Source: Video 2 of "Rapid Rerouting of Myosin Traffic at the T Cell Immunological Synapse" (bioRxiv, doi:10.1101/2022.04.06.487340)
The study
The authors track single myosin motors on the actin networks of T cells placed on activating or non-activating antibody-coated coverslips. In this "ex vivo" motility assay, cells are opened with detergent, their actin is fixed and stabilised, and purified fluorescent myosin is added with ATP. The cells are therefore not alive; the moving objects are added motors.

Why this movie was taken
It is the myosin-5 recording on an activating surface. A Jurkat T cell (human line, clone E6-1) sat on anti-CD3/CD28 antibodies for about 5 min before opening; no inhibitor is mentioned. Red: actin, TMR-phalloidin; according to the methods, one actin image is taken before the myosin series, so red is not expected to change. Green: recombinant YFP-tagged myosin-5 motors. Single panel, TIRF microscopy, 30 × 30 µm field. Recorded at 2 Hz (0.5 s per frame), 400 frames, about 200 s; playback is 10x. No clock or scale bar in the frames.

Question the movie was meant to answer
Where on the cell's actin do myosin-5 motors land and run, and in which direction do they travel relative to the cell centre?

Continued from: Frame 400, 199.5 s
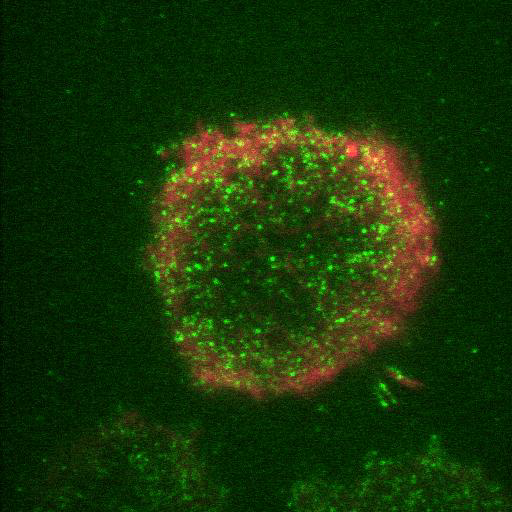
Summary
Detergent-opened, stabilised T cell actin serves as a fixed track for added myosin-5, which walks processively toward barbed ends using ATP. From 0 to 199.5 s, motors occupy mainly a band just inside the dense actin rim. Fewer bright ones bind in the actin-poor middle, and the broadest rim is lightly decorated for its phalloidin signal. The motor pattern is largely renewed within 2–3 s, whereas the sample drifts only about 0.35 µm in the whole recording, so drift cannot explain the turnover. Band signal falls by about a quarter in the first 13 s, probably through bleaching or loss of early-bound motors, then levels off after 40–60 s as new arrivals maintain the pattern.

In the band, motors run mainly toward the cell centre, at about 0.15–0.2 µm/s and mostly for around half a micrometre. On thin bundles outside the cell they run away from it. Motors recur along edge-parallel lines (14–18 s, 48 s) and radial lines beside the broadest rim (30–37, 63–74.5, 158–175 s). No lasting pile-up forms at the edge.

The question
The movie answers it for this one cell. Motors land and run most in the inner band, with fewer in the middle, at the ragged margin and on outside bundles (0.0, 48.0, 109.0, 199.5 s). Among clearly radial runs inside the cell, away from the outermost actin, inward ones outnumber outward ones about three to one, and the inward bias is present in every interval from the start. It is clearest beside the broadest rim and just below it, and nearly absent in the outermost micrometre. Many runs are oblique or edge-parallel, and some links between crowded spots will be wrong, which dilutes the bias. On the outside bundles nearly all followed runs go outward. In the companion recording on a non-activating surface, myosin-5 moves outward along protrusions, so inward travel here is not a general property of the motor. Since myosin-5 walks to barbed ends, the tracks it uses under this activated cell mostly point their barbed ends inward.

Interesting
1. Inward travel opposes the simple picture of barbed ends facing the membrane. Motors may read a population distinct from the branched rim, perhaps the filaments seen radiating toward the centre of activated Jurkat contacts (PMC13371924). I am confident of the direction, not of the filaments' identity. Run headings after Arp2/3 or formin inhibition before opening would test it.

2. The broadest rim holds about half as many detected motors per area as other parts of the rim, despite strong phalloidin. Inward walking would clear motors from it, and crowded or branched filaments may also limit landing. The mismatch is clear, its cause is not; landing rates by zone would separate these.

3. Certain lines are reused for tens of seconds, notably the radial set beside the broadest rim, where successive motors go the same way. They are probably long-lived filaments or thin bundles of uniform polarity; edge-parallel lines may mark arcs, known to be antiparallel (PMC5560663). Headings along each line, overlaid on super-resolution actin, would distinguish them.

4. Bundles outside the cell fill and empty separately: at 48.0 s the brighter is well decorated and the fainter sparse, whereas at 199.5 s the fainter is well covered. Their outward traffic fits microvillus-like cores; the fluctuation could be chance landing or brief pausing near their ends.

